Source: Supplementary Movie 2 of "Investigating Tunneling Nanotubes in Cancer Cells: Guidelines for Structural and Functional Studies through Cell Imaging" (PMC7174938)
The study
A review with the authors' own examples, giving guidelines for imaging tunneling nanotubes (TNTs), thin membrane connections between cells that hang free above the culture surface. It covers culture conditions, live imaging, cytoskeleton, organelle transfer and high-resolution microscopy in several cultured lines.

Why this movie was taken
It is one of three long live recordings used to show how contacts between cells can be followed over time and how different thin cell extensions can be told apart. H28 cells (human pleural mesothelial line) were grown on glass; no treatment is mentioned. Single panel, grey-scale phase contrast, with no fluorescent marker. The matching figure gives a dry 20x objective on a Leica DMI 6000 video microscope. 111 frames; frame interval and total duration are not stated and no clock is printed. Scale bar 50 µm.

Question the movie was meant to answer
Do thin connections between H28 cells appear during the recording, and if so, how do they arise?

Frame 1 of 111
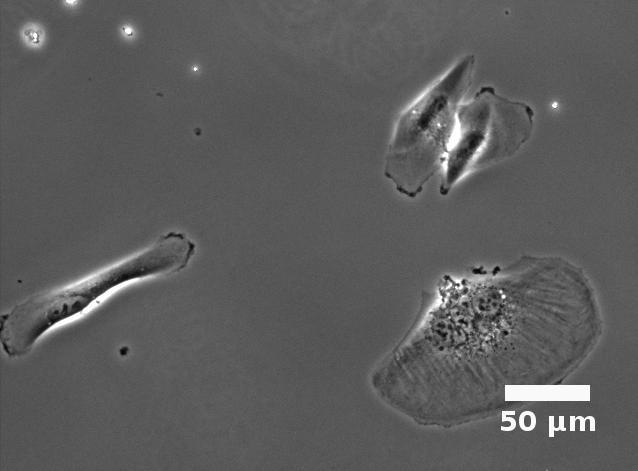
These sparsely plated H28 cells are crawling on glass, and no thin bridge yet joins any separated cells. If they are the NCI-H28 line, they are malignant pleural mesothelioma cells that lack the β-catenin gene (PMC4218765), so firm cadherin junctions may be hard for them to build. Each cell normally moves by polymerising actin at its front, gripping the glass through integrin adhesions and pulling up its rear with myosin. In other cultured cells, tunneling nanotubes arise either when an actin-filled protrusion reaches a neighbour or when two touching cells move apart and draw out a membrane thread. The recording can separate these routes by showing whether contact comes before the thread, though phase contrast alone cannot show whether a thread is open-ended or hangs free of the glass.

The elongated cell has thick, phase-dark ruffles at both ends, so it is probably being pulled by two competing fronts. The two smaller cells already touch along their flanks while their ruffled edges face outward, making them the likeliest pair to draw out a thread if they separate; they could also be recently divided sisters, since no earlier history is recorded. The giant cell has spread into a broad fan-shaped lamella whose radial striations are probably actin bundles or membrane folds. Its organelles crowd toward the concave side, around what look like two nuclei with prominent nucleoli, which would suggest failed cytokinesis or fusion. A tapered margin on that side resembles a retracting rear, but one frame cannot give its direction of travel.

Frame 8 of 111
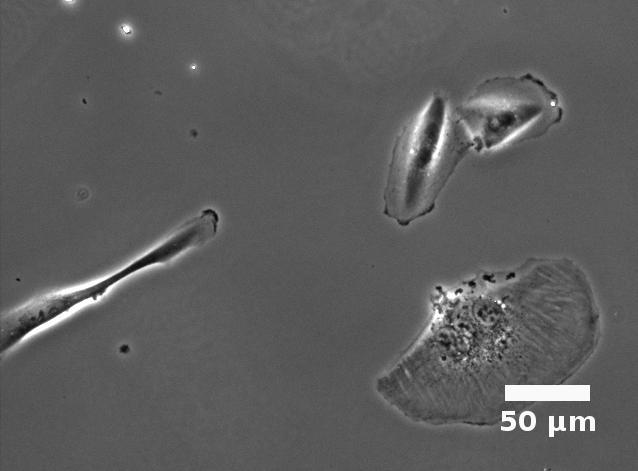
The paired cells are pulling apart while their contact holds, which is the start of the draw-out route to a thread. The right-hand cell abruptly released its pointed lower tail, bunched up against its neighbour, then respread with its ruffled front leading away. The left-hand cell advanced from its opposite end. Their broad flank contact has shrunk mainly to a corner, where the left cell's edge is drawn into a taper ending at a dark knot. The knot may be ruffled membrane held by remaining adhesions or, if these are sister cells, the remains of their division bridge. This is still a short, broad contact, not a nanotube.

The elongated cell's visible front advanced a little over 20 µm as its other end left the field, thinning its middle into a neck. That supports two competing fronts, but the neck joins parts of what appears to be one cell, so it is no intercellular bridge. The giant cell has drawn in the flap on its concave side while its broad lamella barely moved, so it is poorly motile for now.

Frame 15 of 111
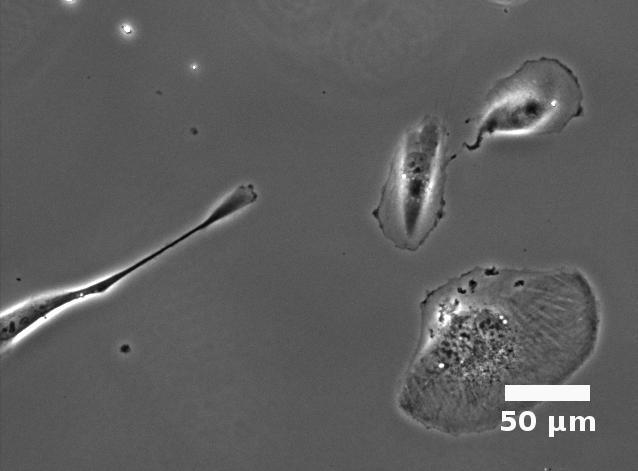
The paired cells have followed the draw-out route to a short strand, but it apparently failed. As the right-hand cell kept crawling away behind its broad front, their shared corner narrowed into a beaded strand roughly 15–25 µm long, then parted. The right-hand cell now trails a kinked tail and its neighbour keeps only a small stub. The kink suggests lost tension and recoil, so the thick strand has ruptured or detached, though phase contrast at 20x could miss a very fine thread left between the ends. The strand was probably a stretched adhesion or retraction fibre. A division bridge is a real alternative, because H28 sister cells filmed in the same study crawl apart drawing out a similar thread with a dark bead; the birth of this pair was not recorded. Open-endedness remains untested.

The elongated cell's front advanced another 25 µm or so, stretching its neck to a thin cord, a reminder that one cell can mimic a bridge.

The giant cell is not simply poorly motile, as I said earlier: it is repolarising. Its upper concave margin now pushes out a ruffled lamella past the dark clumps, while its lower-left corner retracts, probably through redirected actin assembly and local contraction.

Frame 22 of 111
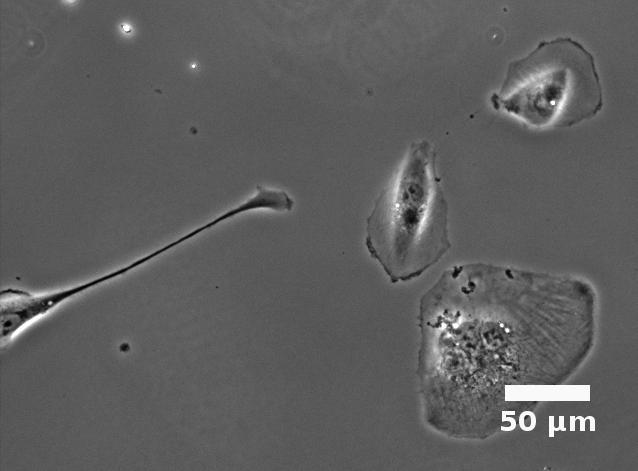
The right-hand cell has completed its rear retraction: it pulled its kinked tail into a compact knot while crawling about 10–15 µm farther away. Two specks on the old line between the pair stayed almost fixed as both cells moved off, so they are probably membrane residues of retraction fibres on the glass. A faint trace seems to run past them, so I cannot exclude a surviving ultrathin thread, but no continuous bridge is resolved.

The left-hand cell's ruffled front has advanced nearly 20 µm and its rear has followed. It now lies only about 10–15 µm from the giant cell, a new opportunity for contact.

The giant cell has pulled in its lower-left corner by about 15 µm, turning its concave margin nearly straight, while its striated far side barely moved. Repolarisation has mostly reshaped it so far.

The elongated cell has stretched its cord to over 100 µm: its front gained about 20 µm while its body shifted the other way, keeping the cord taut and straight, probably supported by microtubules and actin.

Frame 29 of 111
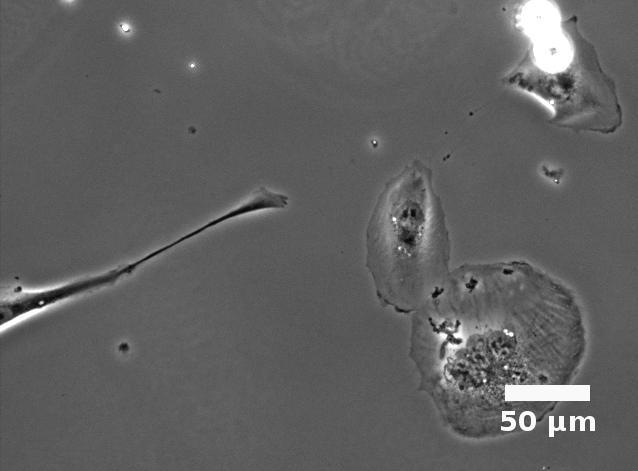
The left-hand cell has crawled into the giant cell, making a new contact from which a thread could later be drawn. Its front advanced nearly 20 µm and its rear followed, leaving no resolvable gap along their shared margin, though phase contrast cannot show whether junctions have formed.

Behind it, the stub has come off its flank and been pulled about 17 µm toward the right-hand cell, while the two specks on the glass kept their places about 10 µm to its side. A hair-faint line runs between the stub and the right-hand cell's rear, so the stub is probably still tethered to that cell by a residual fibre; the left-hand cell no longer holds it, so this is not a bridge between the two.

The right-hand cell now has a bright rounded doublet on it. The pair entered abruptly from beyond the field edge, so it drifted in and settled; the spread cell beneath shows that this cell was not the one rounding for mitosis.

The giant cell has rounded off its striated corner while its opposite margin spreads.

The elongated cell's front stalled as a thickening with small ruffles travelled about 45 µm along its cord, probably cytoplasm with an actin-driven leading edge. This may reinforce the cord.

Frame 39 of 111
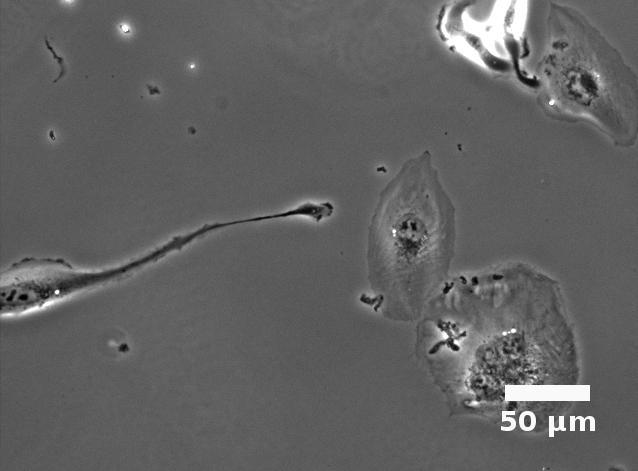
The rounded doublet proves to be living cells that are attaching and spreading, not inert material. They flatten into dark, ruffled processes, and one now reaches the right-hand cell's margin. Their paired shape would fit daughters of a division outside the field as well as two cells settling together. As the right-hand cell crawls away, this contact could be drawn into a thread.

The old stub slid nearly 20 µm farther toward the right-hand cell, then abruptly slipped back about 10 µm just as that cell's knotted rear let go and was pulled in; the two specks barely moved. This fits a residual fibre that tethered the stub to the retreating rear and went slack when the rear released. The faint line is no longer resolved.

The elongated cell's front has advanced about 25 µm to roughly 20 µm from the left-hand cell, while cytoplasm thickens its cord and its nucleated body enters behind, so this front is probably winning.

The left-hand cell has lost its leading ruffles and barely moved while touching the giant cell, consistent with contact inhibition; no thread joins them.

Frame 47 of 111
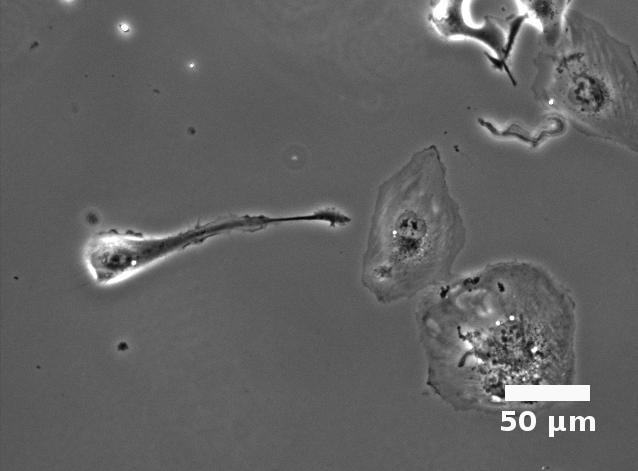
The elongated cell has resolved its tug-of-war in favour of the end facing the left-hand cell: its rear let go and the nucleated body is catching up. Its now-visible concave rear pulled into a trailing corner, then rounded up, probably as myosin contraction overcame the last adhesions. The body moved about 45 µm, fastest after the rear came into view, while the front gained only about 10 µm. Its fan of ruffles collapsed to a point roughly 10 µm short of the left-hand cell, so there is still no contact.

The doublet cells have spread apart, and the process that touched the right-hand cell withdrew, leaving a gap of about 10–15 µm without a resolvable thread; another part of the group now abuts that cell higher up. The wavy strand beside it appeared abruptly and joins no second cell, so it is probably drifting debris.

The old stub now lies still on the glass beside the two specks. With its tether to the right-hand cell gone, it is probably inert residue of the first pair's strand, which further weakens the surviving-bridge possibility.

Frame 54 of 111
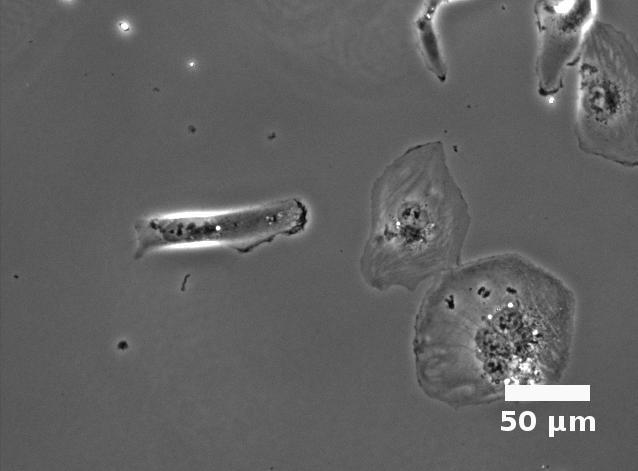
The elongated cell has collapsed its cord back into its body, so this cell's bridge-like thread was its own process and joined no neighbour. The unattached tip slid back about 25 µm, fastest midway through the interval, while the rear advanced about 30 µm and granular cytoplasm near the nucleus moved forward 40–50 µm. Myosin contraction and weak tip adhesion probably drove the shortening. A blunt ruffled front then replaced the point, but the gap to the left-hand cell has widened to about 35 µm.

The doublet cells' facing processes met, then recoiled abruptly, and a faint thread about 25 µm long spanned the gap for a single frame before it was lost. This is the draw-out route again, but the thread broke or thinned out of sight within one step. A bright line at the field edge may still link the cells higher up, but it is cut off. One doublet cell has extended along the right-hand cell, which pulled in its adjoining margin, possibly contact-induced retraction; a short process remains between them.

The left-hand and giant cells still touch at a narrow corner, with no drawn-out thread. The wavy strand drifted away, confirming debris.

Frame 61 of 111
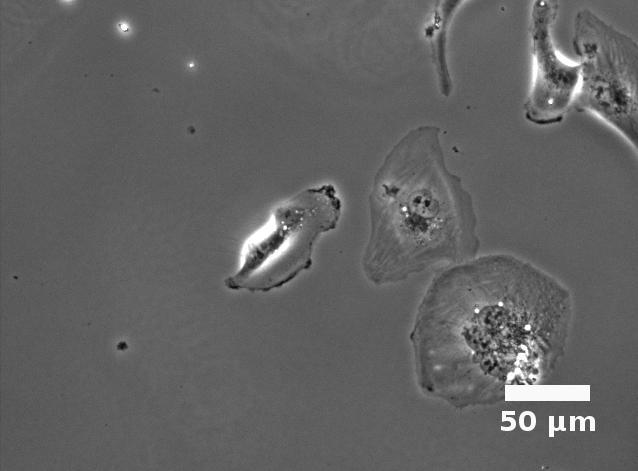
The elongated cell has released its last rear attachment and turned its driving edge sideways. Its rear narrowed to a taut tail, then snapped in, advancing about 50 µm within a few frames, which suggests that stored tension and myosin contraction overcame the final adhesions. Fine retraction fibres trail behind it toward bare glass and reach no neighbour. A small ruffle on its flank grew into a broad lamella, probably through sideways actin assembly, while the front closed the gap to the left-hand cell to about 17 µm, still without contact.

The right-hand cell has pulled in its lower lobe but stays joined to the advancing doublet cell at a short, thick neck between bright concave margins. This is a candidate for drawing out a thread, not yet a nanotube.

In the giant cell, the dark clumps moved inward to the perinuclear mass, probably by retrograde actin flow or uptake and microtubule transport. Its contact with the left-hand cell broadened slightly.

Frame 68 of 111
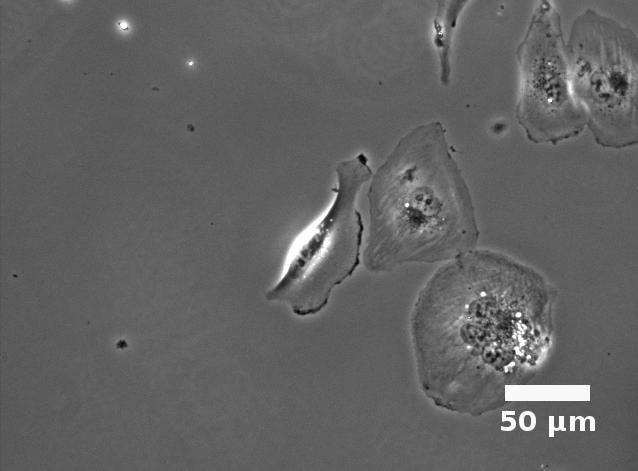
The elongated cell has made its first apparent contact with the left-hand cell by crawling into it, not by extending a long thread. Its sideways lamella and tip advanced together about 25–30 µm while its tail followed, so the broad front was probably carrying the whole cell. The tip meets the neighbour's flank only near the end of the interval. Ruffles have faded along the tip edge facing the neighbour but persist at its free corner and along the lamella, which remains a few micrometres short. This fits local contact inhibition, probably through lowered Rac activity.

The neck between the right-hand and doublet cells drew out no thread: both cells spread again and now abut along their flanks, so this candidate has gone the other way.

The giant cell has pulled in its margin away from the left-hand cell by about 10 µm, bringing refractile granules close to that edge, so it may be becoming a rear. The left-hand cell's lower margin retracted slightly, narrowing their contact again, still without a resolvable thread.

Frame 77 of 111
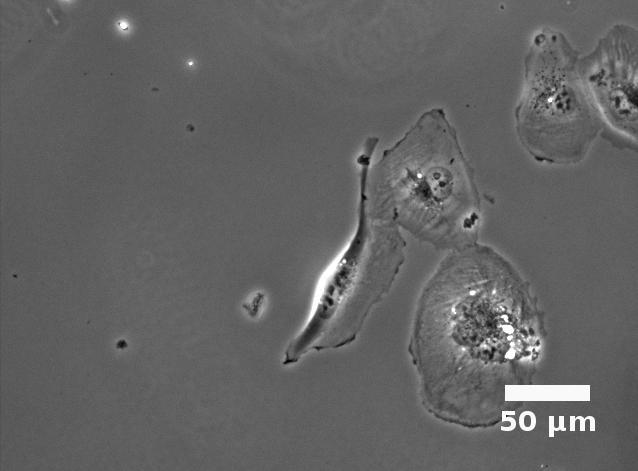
The elongated cell has turned its first touch into a broad contact with the left-hand cell. Its lamella closed the remaining gap almost at once and lost its dark ruffles along the shared edge, while its free margin kept ruffling. This strengthens the contact-inhibition reading. The left-hand cell yielded: its lower corner drew back roughly 25–30 µm, its nucleus shifted away, and the lamella filled the space. Slight overlap is possible.

The elongated cell meanwhile shifted its body about 25–30 µm away from its upper tip and extended the opposite end about 40 µm. Because the knot near that tip stayed fixed, the former leading process was stretched to a cord a few micrometres wide. This is probably a new tail held by adhesions. Its end flares beside the neighbour without a clear join, so it is no nanotube.

The right-hand and doublet cells remain joined without a thread, while the cell above abruptly withdrew its process. The giant cell spread modestly opposite its narrow contact with the left-hand cell.

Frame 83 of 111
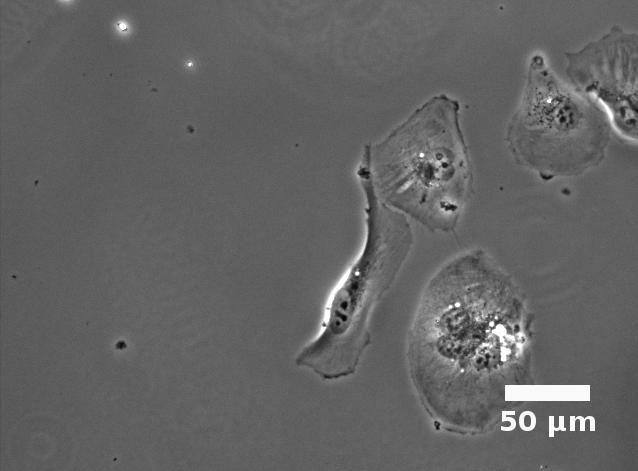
The left-hand and giant cells are separating with their last contact still held, drawing out the thinnest thread seen so far between two well-viewed cells. Their narrow corner first became a neck with concave, scalloped edges. It then thinned quickly to one or two strands and finally to a hair-like line about 15 µm long. The left-hand cell did most of the pulling: its far tip advanced about 8–10 µm while its contact corner withdrew by a similar amount. The giant cell's apex moved back only a few micrometres.

This is the draw-out route, with contact clearly preceding the thread, so it is the best nanotube candidate yet. The line fades near the giant cell, however, and could be a retraction fibre stuck to the glass or already detached.

The elongated cell's lower lamella broadened as its upper tail narrowed. The knot, fixed until now, slid about 7 µm toward the body, suggesting its adhesions are yielding. The granular doublet cell drew its top down about 14 µm and advanced its lower front, while staying in contact with the right-hand cell along a narrowing flank, without a resolvable thread. The right-hand cell itself now lies mostly beyond the field edge.

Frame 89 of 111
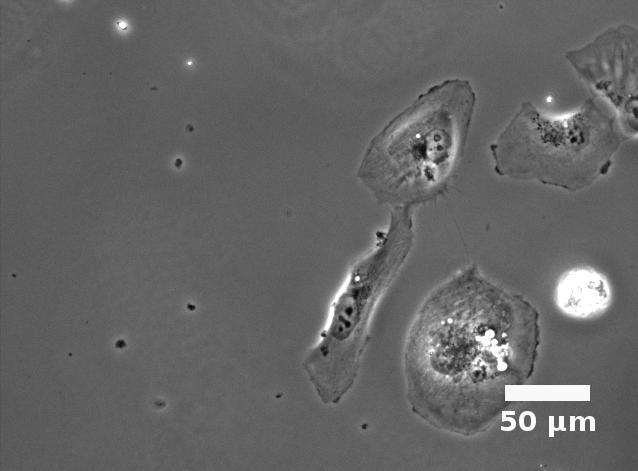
The thread between the left-hand and giant cells has survived further separation and roughly tripled in length to about 40–45 µm, making it a much stronger draw-out nanotube candidate. The left-hand cell retracted its contact corner nearly 20 µm, while the giant cell moved its apex back about 10 µm. The line now reaches that apex, which sharpened into a point, so detachment looks unlikely and the thread probably carries tension. Its straightness across the gap fits suspension above the glass, but a taut retraction fibre would look equally straight, and phase contrast cannot show open ends. Short spikes beside its root are probably retraction fibres.

The elongated cell pulled in its tail, carrying the knot nearly 40 µm toward the body and narrowing its contact with the left-hand cell to a short neck, another possible thread source.

The doublet cell's top collapsed abruptly in one step, leaving a concave, bright rear, then its opposite margin spread. The giant cell's granule-rich edge now extends a ruffled lamella, so my suggestion that it was becoming a rear looks wrong. The new rounded body probably settled or drifted in.

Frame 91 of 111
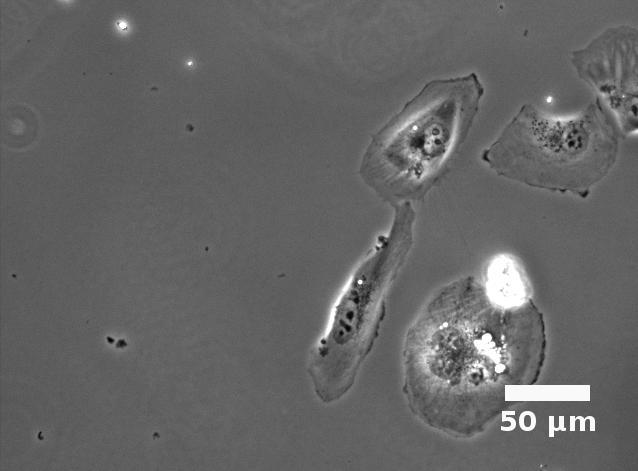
The thread between the left-hand and giant cells has dimmed to about half its earlier contrast but can still be traced across the gap, so the best nanotube candidate is weakened rather than clearly lost. The giant cell's apex narrowed to a small peg, then blunted and drew back about 7 µm in all, while the left-hand cell advanced its far tip about 5 µm and retracted the spiky corner that held the other root. Loss of the taut point fits falling tension or a root letting go; further thinning or a small shift out of focus would also dim the line.

The rounded body moved about 30 µm, then roughly 15 µm more, onto the giant cell's margin and became oval. It is probably a loosely attached cell that was carried there and is starting to adhere; overlap alone does not prove a junction.

The elongated cell has narrowed its neck to the left-hand cell further while ruffling along its flank, so this contact could still draw out a thread.

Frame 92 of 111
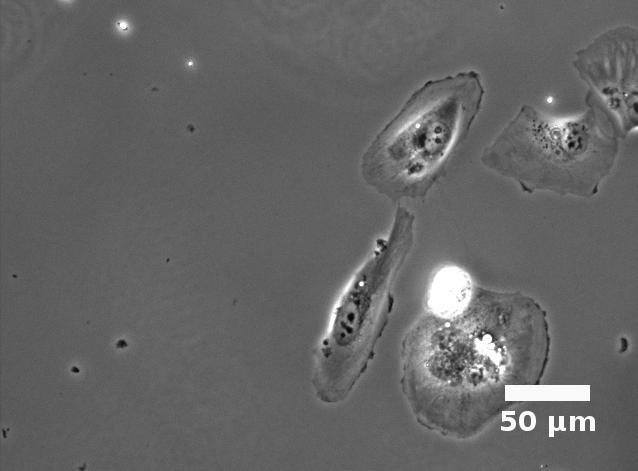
The rounded body has not settled: it shifted about 30 µm in this single step, along the giant cell's upper margin, and became rounder again. My suggestion that it was starting to adhere therefore looks premature. A jump this large without a spread edge fits a loosely held cell rolling or carried by the medium, rather than crawling.

The thread between the left-hand and giant cells is fainter still, close to the limit of detection, but weak segments remain on its old track, so rupture is not shown. The rounded body now sits over the place where the thread met the giant cell, so its halo hides whether that root still holds, and its passage could itself disturb the line.

The elongated cell has drawn the free corner of its tail back by a few micrometres, reducing its hold on the left-hand cell to one tapered corner. Tail contraction against this last contact could draw out a thread or break it. The doublet cell flattened its dark ruffle at one corner and raised another along its lower front, probably redistributing actin assembly.

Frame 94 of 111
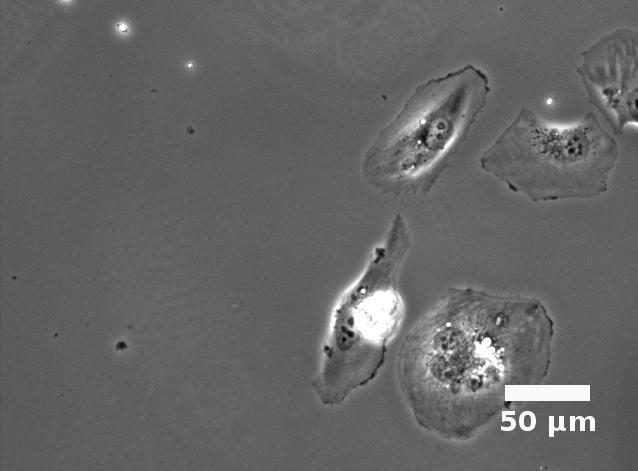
The elongated and left-hand cells have parted without leaving a clear thread, so this contact also failed to make a lasting bridge. The tail's last corner let go first, opening a gap of roughly 10 µm that then barely widened, while the tail tip narrowed to a jagged point. The left-hand cell also advanced its far tip by a few micrometres, so opposed pulling probably broke a weak adhesion.

The left-hand and giant cells are still linked by a faint line about 50 µm long, running from the left-hand cell's spiky margin almost to the giant cell's upper edge. Its half nearer the giant cell swung sideways by 3–4 µm while the other half kept its place, so that half was not stuck to the glass until now; it probably came loose or slack, perhaps pushed by the rounded cell as it rolled over the root. No pointed root is left on the giant cell, so attachment there is doubtful.

The rounded cell left the giant cell and now lies over the elongated cell's body, moving about 10 µm and then roughly 40 µm. This further supports passive rolling or drift, and overlap does not show attachment.

The doublet cell drew its side margin inward slightly, narrowing its contact with the right-hand cell, without a resolved thread.

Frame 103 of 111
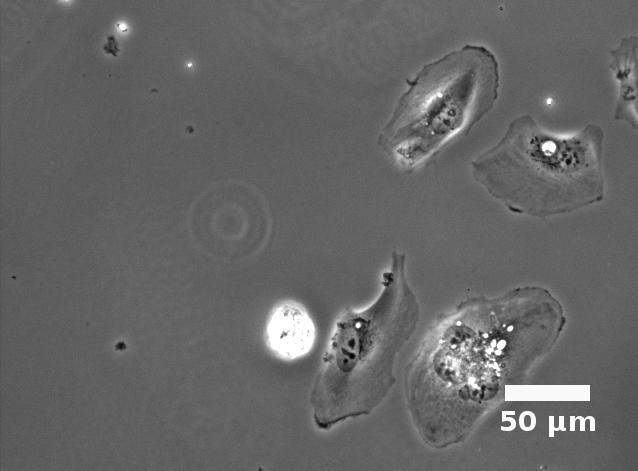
The last cell-to-cell contact in view has broken too: the right-hand and doublet cells let go about midway through the interval. The right-hand cell then withdrew mostly out of the field while the doublet cell advanced its lower front about 10 µm. Their gap shows no thread, so here separation alone did not produce a nanotube.

The faint line left between the left-hand and giant cells stayed fixed on the glass while the left-hand cell crawled away from its upper end. A suspended, anchored nanotube should have followed that cell, so the line is now best read as a retraction fibre or a collapsed thread lying on the glass.

The left-hand and elongated cells have moved from about 10 to nearly 50 µm apart. For a few frames at the start a hair-faint strand about 15 µm long seemed to join them, at the limit of detection, then disappeared. The left-hand cell advanced its ruffled tip and pulled in its spiky rear by similar amounts. The elongated cell shortened its tail over 20 µm, knot included, and spread a lamella toward the giant cell, probably contracting its rear behind new actin assembly.

The giant cell has become an oblong by retracting its lower-right flank about 15 µm, while bright vesicles spread around its nuclei. The rounded cell lingered over the elongated cell, then jumped about 40 µm onto glass without a visible tether. The bright sphere appearing abruptly beside the doublet cell's nucleus may be a vacuole or a settled particle.

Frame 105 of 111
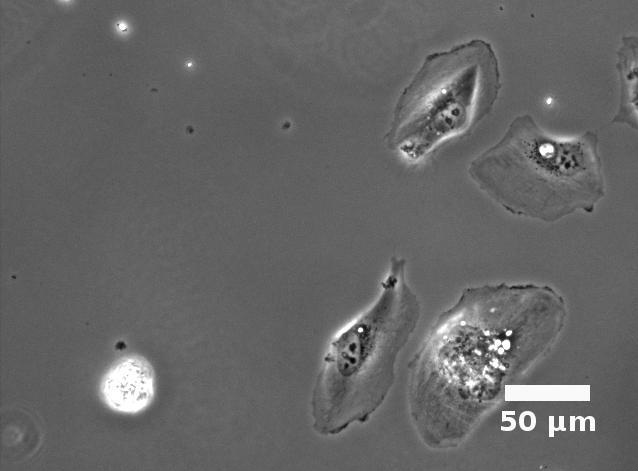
All five spread cells in view remain separate, so this interval shows no lasting bridge following the lost contacts. The faint line between the left-hand and giant cells persists in the same place on the glass, unmoved by either cell, which fits an adherent fibre rather than a working nanotube.

The rounded cell travelled about 50 µm in each of two successive steps across bare glass, with no spread front or visible tether. Its surface pattern also changed from step to step, which fits rolling or drifting in the medium, so it has still not adhered.

The elongated cell pulled in the shoulder above its nucleus, turning that flank into a straighter, bright edge, probably under contractile tension. Its lower front advanced only a few micrometres as ruffles redistributed along it.

The left-hand cell extended its ruffled front and withdrew its rear by roughly 5 µm each, so protrusion and retraction stay matched. The giant cell filled a shallow dent in its upper margin, mainly in the last step, with ruffles now along that edge, probably from wider actin assembly.

The right-hand cell, at the field edge, now points a corner toward the doublet cell across about 10 µm; any line between them is too faint to call a thread.

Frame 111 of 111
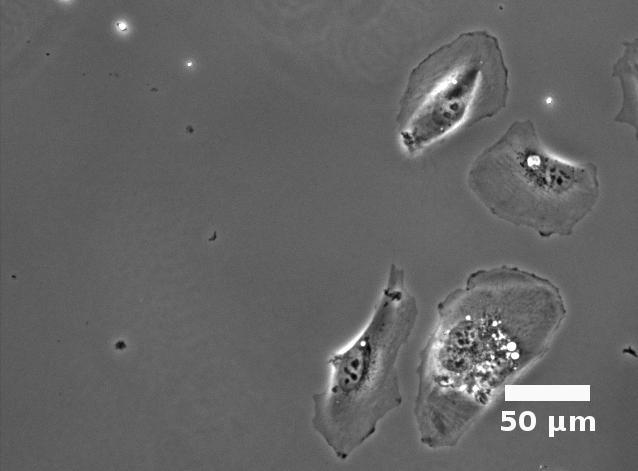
The recording ends with all five spread H28 cells still crawling separately and no resolvable bridge between them. The only sustained bridge candidate was the thread drawn out as the left-hand and giant cells separated; the faint line it left on the glass has now also dropped below detection. Its suspension and open-endedness remain unproven, and none was seen to arise by a protrusion reaching a neighbour.

The doublet cell abruptly pulled in the corner facing the right-hand cell at the field edge, by nearly 20 µm, then pushed its lower front out roughly 9 µm. This widened the gap to nearly 30 µm with no thread, so the faint line noted earlier probably joined nothing. Its bright sphere shifted along with the nucleus, favouring a vacuole or firmly attached particle over a loose one.

The giant cell extended its ruffled upper lamella about 10 µm, the elongated cell its lower front about 14 µm, and the left-hand cell advanced while retracting its rear, probably coupling actin assembly to myosin contraction. The rounded cell left the field, having never visibly spread.

